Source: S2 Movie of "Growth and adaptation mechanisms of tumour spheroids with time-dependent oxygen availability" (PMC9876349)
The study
The authors grow spheroids of human melanoma cell lines in normoxia (21% oxygen), hypoxia (2% oxygen) or conditions switched from one to the other, and combine measurements of overall size and internal structure with mathematical modelling.

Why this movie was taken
It is part of the re-oxygenation experiments. Confocal images of fixed spheroids give only end-point snapshots, so live spheroids were also followed over time. A WM983b spheroid (5000 cells seeded per well, on non-adherent agarose) was grown in hypoxia and moved to normoxia 5.5 days after seeding. Single-panel brightfield time-lapse, IncuCyte S3, 10x objective, 37°C, 5% CO2; no fluorescence is shown, so dark and light reflect transmitted light only. The paper identifies the dark central region at the start as the necrotic core. One image per hour for seven days after re-oxygenation; the clock (bottom right) reads 0d 0h 0m to 7d 0h 0m. Scale bar 400 µm; field 1.75 x 1.29 mm.

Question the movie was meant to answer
What happens, if anything, to the spheroid's overall size, shape and internal structure after oxygen is restored?

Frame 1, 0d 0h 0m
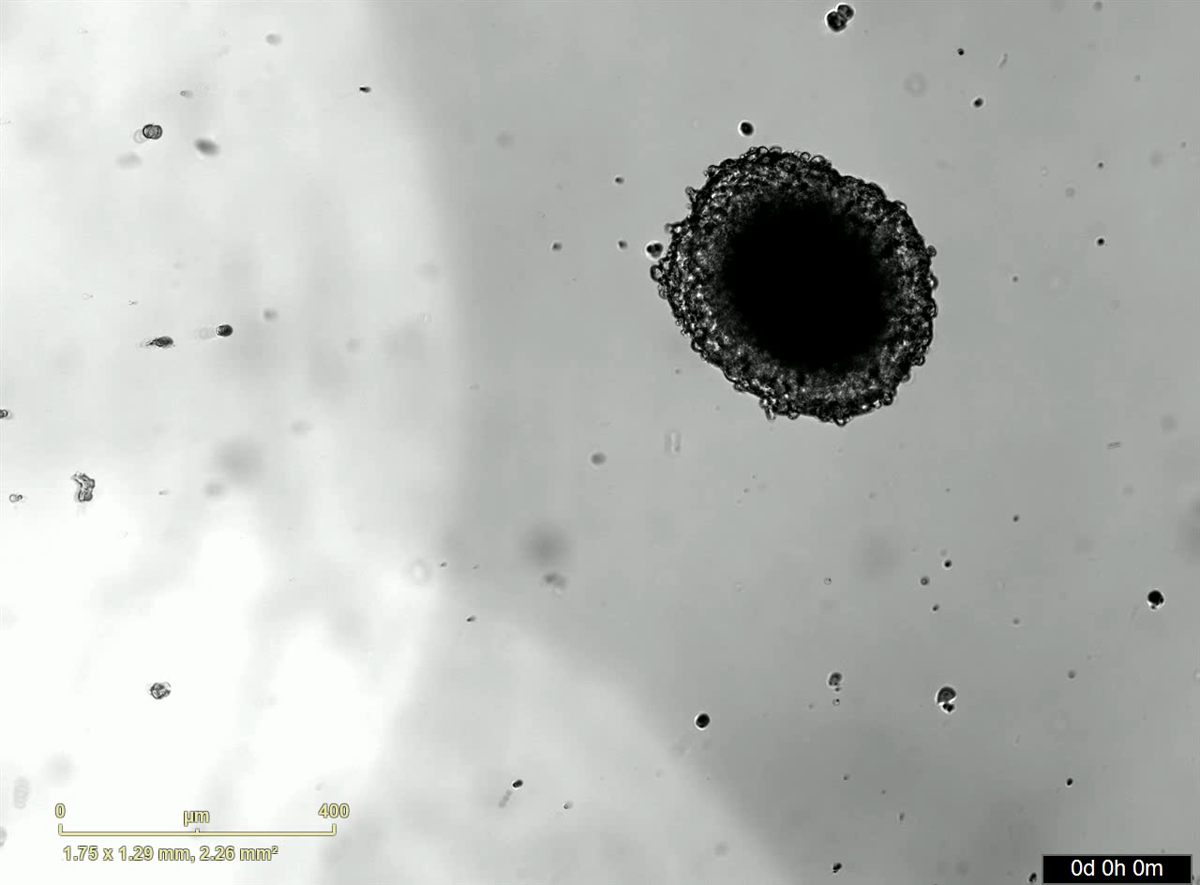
The WM983b melanoma cells have built a spheroid, a ball with no blood supply that lives on what diffuses in from the medium. On agarose they cannot attach to a substrate, so they adhere to one another. Cells at the surface consume oxygen and nutrients before these reach the middle. In spheroids generally, this leaves proliferating cells outside, arrested cells deeper in, and a necrotic core where supply falls too low. Grown at 2% oxygen, this one started with a shallow supply, so its core probably formed early and large. Moving it to 21% oxygen should let oxygen penetrate further. The experiment asks whether the living rim then thickens, and what becomes of the dead material it encloses.

At the switch, the spheroid is compact and slightly oval, about 400 µm across. Its rim, roughly 60–90 µm thick, passes light and is packed with rounded cells, some bulging from the surface. It surrounds an opaque region about 250 µm wide that the paper identifies as the necrotic core; the spheroid's thickness probably adds to that darkness, and brightfield cannot separate cycling from arrested cells. The core is centred and enclosed on all sides, as inward diffusion predicts. A few single cells and fragments lie outside, not incorporated.

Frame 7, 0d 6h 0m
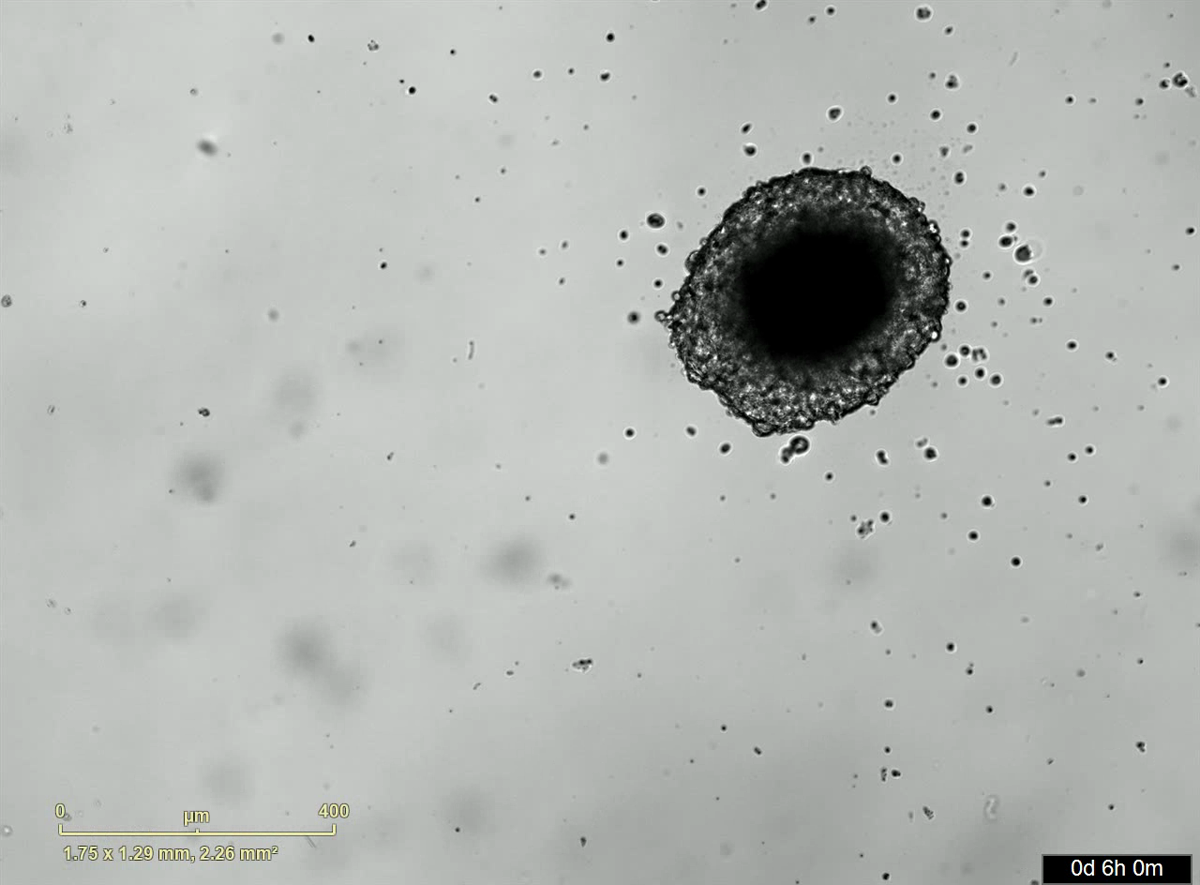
Oxygen has had ample time to reach the living cells: across a few hundred micrometres it diffuses in minutes. Growth takes many hours, and the spheroid is still about 400 µm across, with no clear net growth. Its oval outline has reoriented over these hours, so the unattached ball has probably rolled or tilted on the agarose, though some reshaping is possible.

The opaque region has narrowed from about 250 to roughly 190–230 µm, and the light-passing rim now looks broader, especially on one side. Dead cells cannot be revived by oxygen, so this is not yet evidence of a recovering core; the new viewing angle and more even illumination could explain much of it. The surface cells bulge less, suggesting a tighter fit or the loss of loose cells.

Many more single round cells and fragments now surround the spheroid. They may be shed from its surface, or be debris from the move settling around it.

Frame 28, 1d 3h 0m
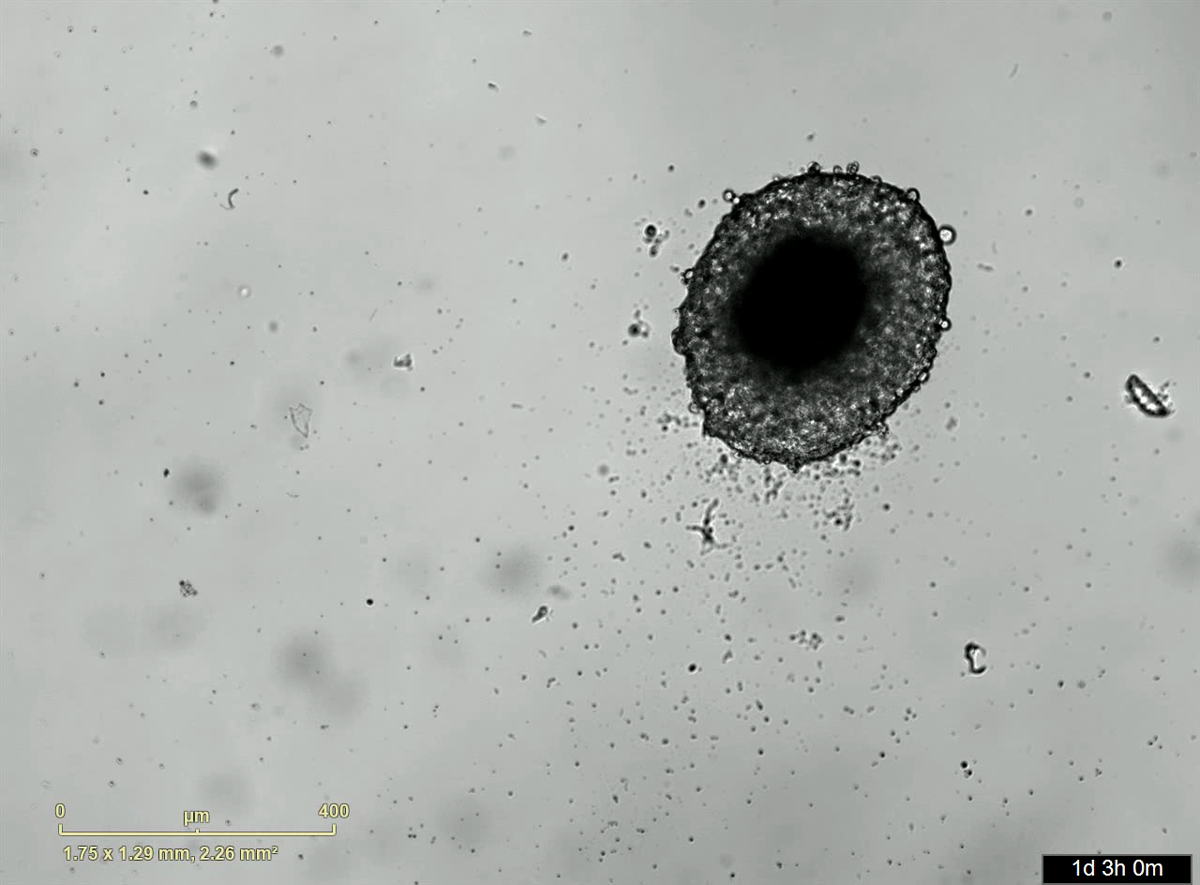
The living tissue has begun to expand within this first day. Projected area stays flat until about 8 h, then rises a little almost every hour and ends about 13% above its value at 6 h; the spheroid now measures about 380 by 460 µm. The unattached ball keeps turning, but the rise continues through each change of direction, so a new view is an unlikely cause. Re-oxygenated cells are probably dividing faster than they are lost, after a lag of several hours.

The opaque region is slightly smaller, about 180 by 215 µm, and no longer quite centred: the light-passing layer is about 80 µm thick on one side and 115–130 µm elsewhere. The new volume is therefore light-passing tissue, while dead material may be compacting or breaking down. A tilted view of an off-centre core could contribute to the asymmetry, and brightfield cannot show divisions here.

Fine fragments, mostly smaller than whole cells, have gathered beside the thicker side since about 13 h, while most of the larger scattered bodies have gone. They are probably remains of dead cells, shed by the spheroid or collecting in a low spot of the agarose; no opening to the core is visible.

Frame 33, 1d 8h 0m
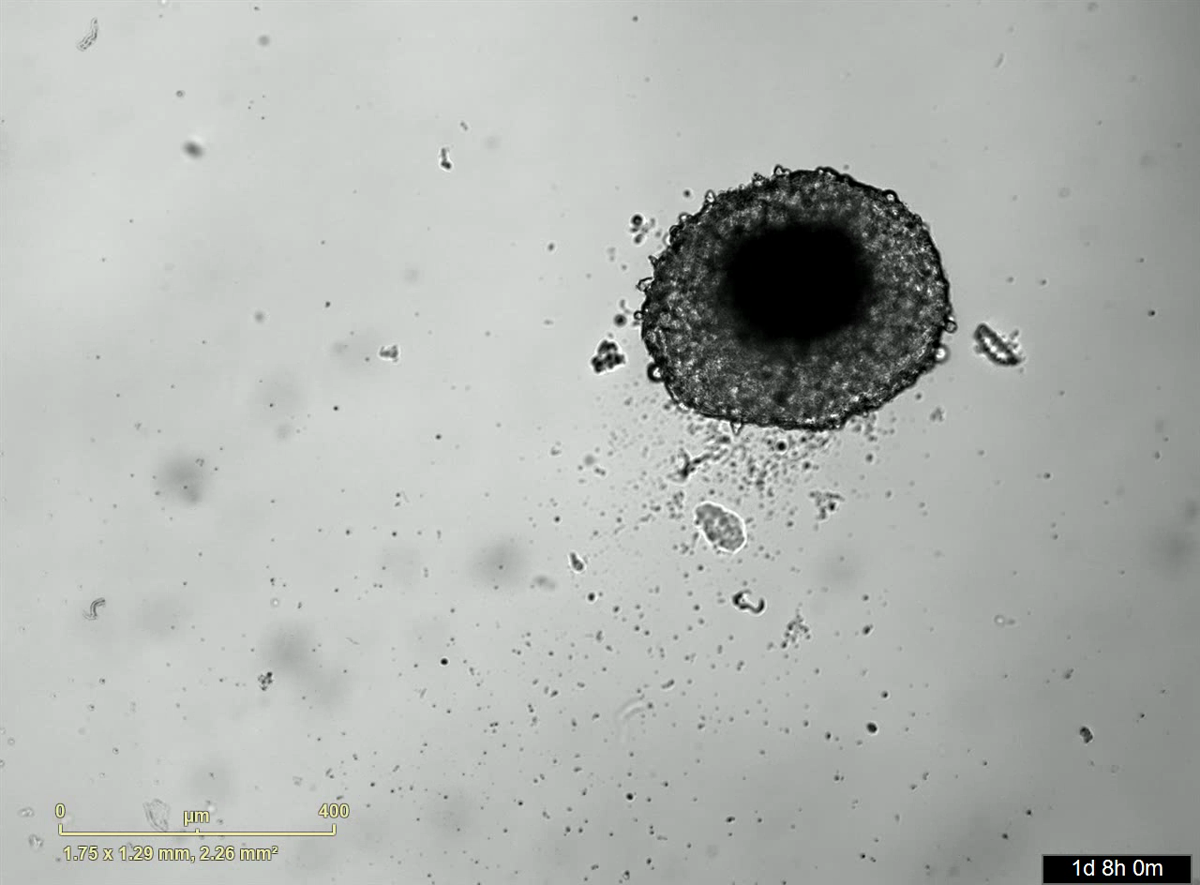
Over these five hours the spheroid mainly turns as one body and shows no measurable net growth. It now measures about 380 by 450 µm, so its projected area is essentially unchanged. The long axis, the off-centre core and what looks like the same protruding surface cell all swing by about 50° in the same direction. This favours rotation of a cohesive cell mass over reshaping. The agarose gives the cells nothing to grip, so medium currents or small imbalances probably move it.

The opaque region is still about 175–210 µm across, and the light-passing layer about 80–125 µm thick. The uneven rim therefore probably belongs to the spheroid itself. Re-oxygenation has not visibly altered the core here; any new cell production is too slow, or too balanced by loss, to register.

The fine fragments stay put while the surface turns past them, and larger clumps drift in from elsewhere. That supports collection in a low spot of the agarose, rather than leakage from one site.

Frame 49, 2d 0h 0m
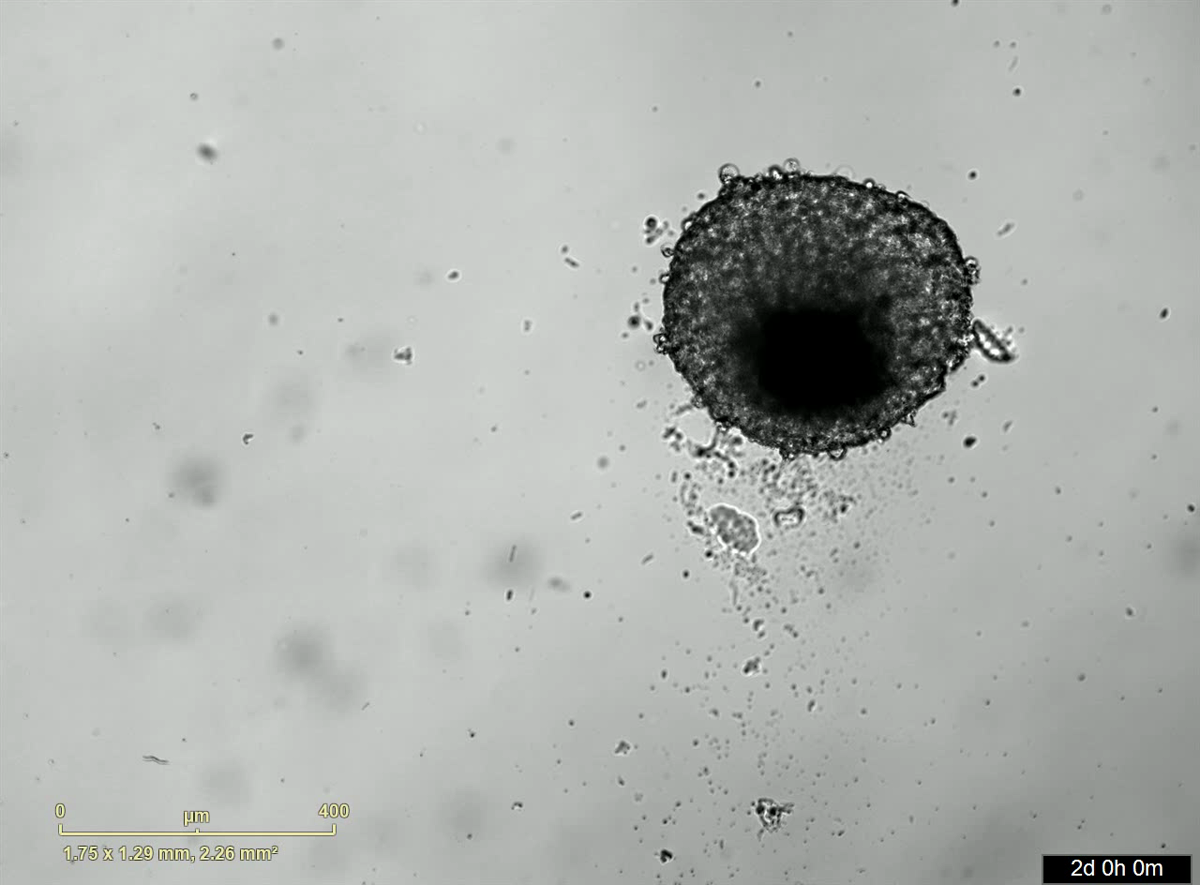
The spheroid keeps gaining tissue, probably as cells in the re-oxygenated rim divide or survive longer. It measures about 415 by 470 µm, with projected area up by a tenth in 16 hours, continuing the slow rise of the first day.

It has also turned through roughly half a circle, gradually and unevenly at first and then through about 120° in the last five hours. The core is carried round with the whole mass, as expected of cohesive cells lying loose on agarose.

The opaque region is still about 170 by 215 µm but has moved steadily off centre, from about 30 to 70 µm, leaving about 55–60 µm of light-passing tissue on one side against about 190 µm opposite. Because the offset climbs smoothly while the body turns, real displacement of the core is more likely than a chance view, though a slow tilt could add to it. In the companion movie of the same cell line, the core likewise drifts to the edge after re-oxygenation. The rim may be growing unevenly, or living cells may be pushing the dead material aside. Clear, rounded cells bulge from the surface, most obviously far from the core. They could be dividing or detaching, which brightfield cannot distinguish.

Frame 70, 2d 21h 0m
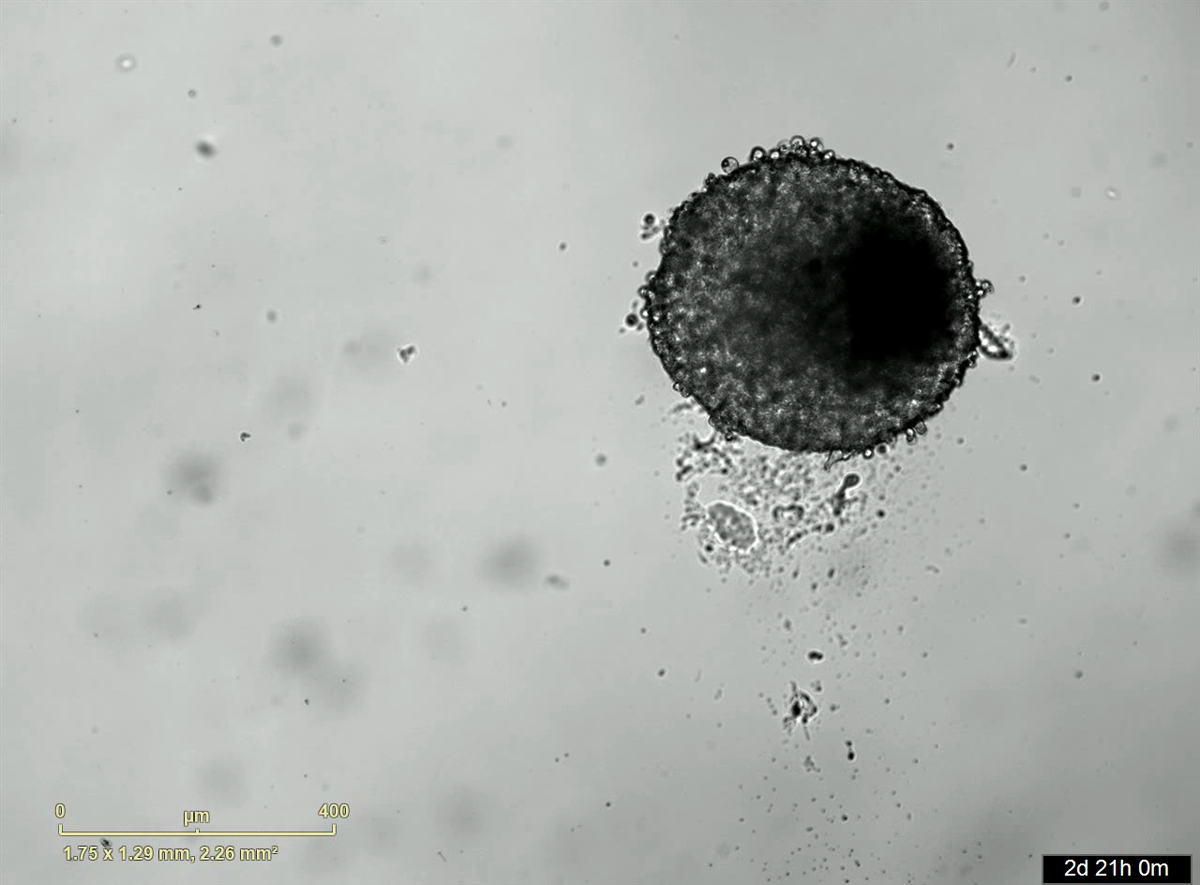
The spheroid is still growing, as re-oxygenated cells probably divide faster than they are lost. It measures about 450 by 505 µm, roughly 15% more projected area in 21 hours. The cell mass swung by about 70° in the first four hours, then rocked back and forth by some 20–45°. The area rose steadily through these swings, so viewing angle is an unlikely explanation.

The sharply bounded core is about 165 by 210 µm, much as at two days, and now lies beneath only about 35–50 µm of tissue, with over 250 µm opposite. Its offset from the centre has grown from about 70 to 100 µm. Uneven growth could leave dead material behind on one side, or living cells could displace it by rearranging; tilt may exaggerate either. The covering layer looks unbroken, with no visible release.

A second, fainter darkening appears near the spheroid's own centre, inward of the core's edge. Light passing there falls from about 12% of background at 2d 15h to about 7% now, while the spheroid's width hardly changes. Unseen thickening, denser packing or new cell death far from the supply could each cause this. Rounded cells continue to bulge from the surface.

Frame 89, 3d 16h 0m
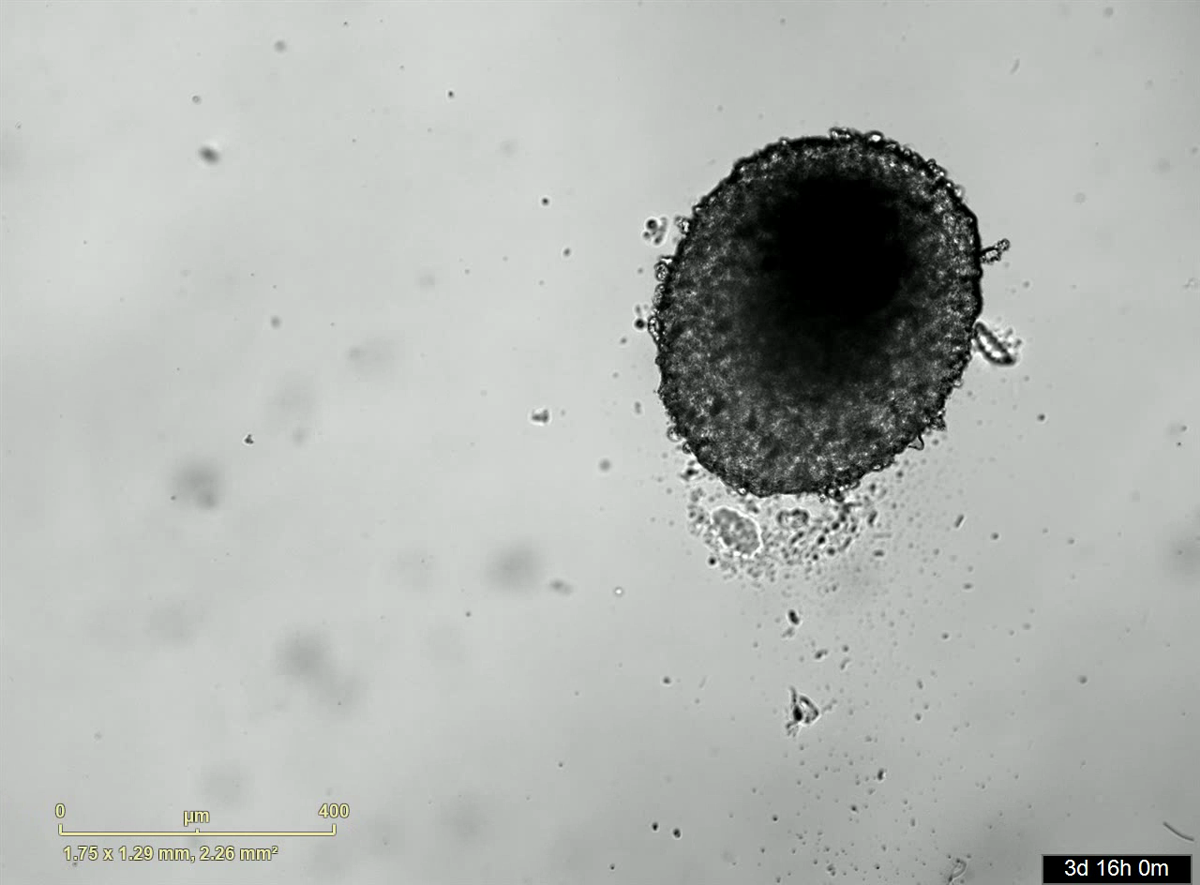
The spheroid keeps gaining tissue, rather faster than before, as its re-oxygenated cells probably divide faster than they are lost. It now measures about 470 by 565 µm, roughly 17% more projected area in 19 hours, most of it in length. The body rocked by 20–40° within an hour or two several times, and ended some 70–80° from its start, carrying the core with it. The area rose through all of these swings, so growth is a better explanation than a changed view.

The opaque region has broadened to about 230 by 300 µm. The fainter zone at the spheroid's centre has deepened and joins the inner side of the old core, whose sharp inner edge is now lost. Light there has dropped to under 1% of background, although the spheroid is only about 5% wider, and tissue 80–120 µm inside the far surface stays as clear as before. Extra depth alone seems a weak explanation; new necrosis at the centre is plausible, since normoxic WM983b spheroids first develop necrosis at a radius near 150 µm [PMC8741212], but brightfield cannot show death.

About 60–65 µm of tissue covers the core's outer side, slightly more than before. The surface remains closed, and the spheroid overlies part of the stationary debris.

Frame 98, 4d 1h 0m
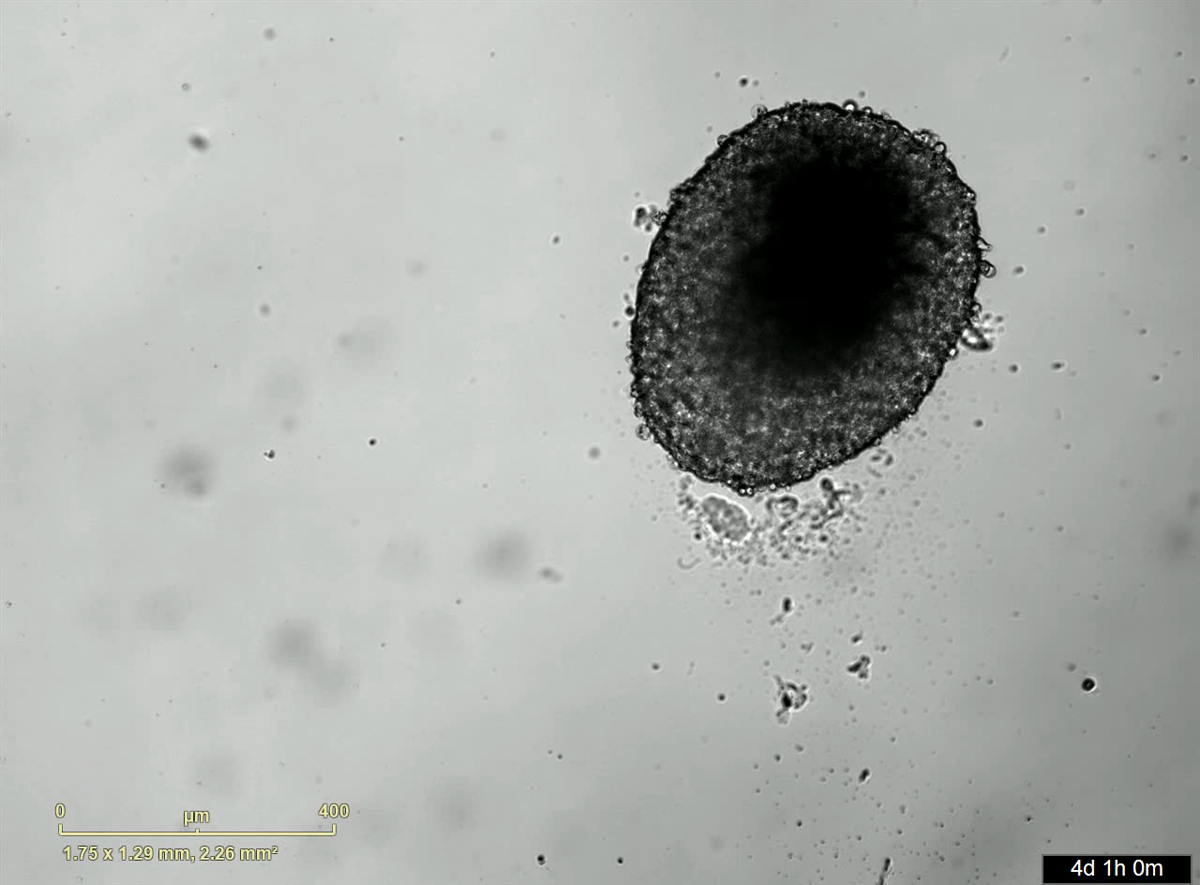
The spheroid is still adding tissue at about the previous rate, probably because cell division outpaces loss throughout a thicker living layer. It measures about 475 by 610 µm, some 10% more projected area in nine hours, almost all of it in length. Enlargement was gradual while the mass slowly turned by roughly 30–35°. In the last hour it swung most of the way back and kept the gain, so real growth is likely.

The opaque region has enlarged to about 250 by 340 µm, stretched along the long axis, with about 60–65 µm of lighter tissue at the nearest end and 220 µm opposite. It now looks like two parts that have met: the old core toward one end and the newer dark zone at the spheroid's centre, with a notch between them on one flank. New necrosis where supply is poorest would produce this, and so, in part, would a deeper cell mass blocking more light; brightfield cannot separate them. A simple swelling of the old core fits less well, because the growth is on its inner side. The surface remains closed, with small rounded cells bulging around it and no visible release of core material.

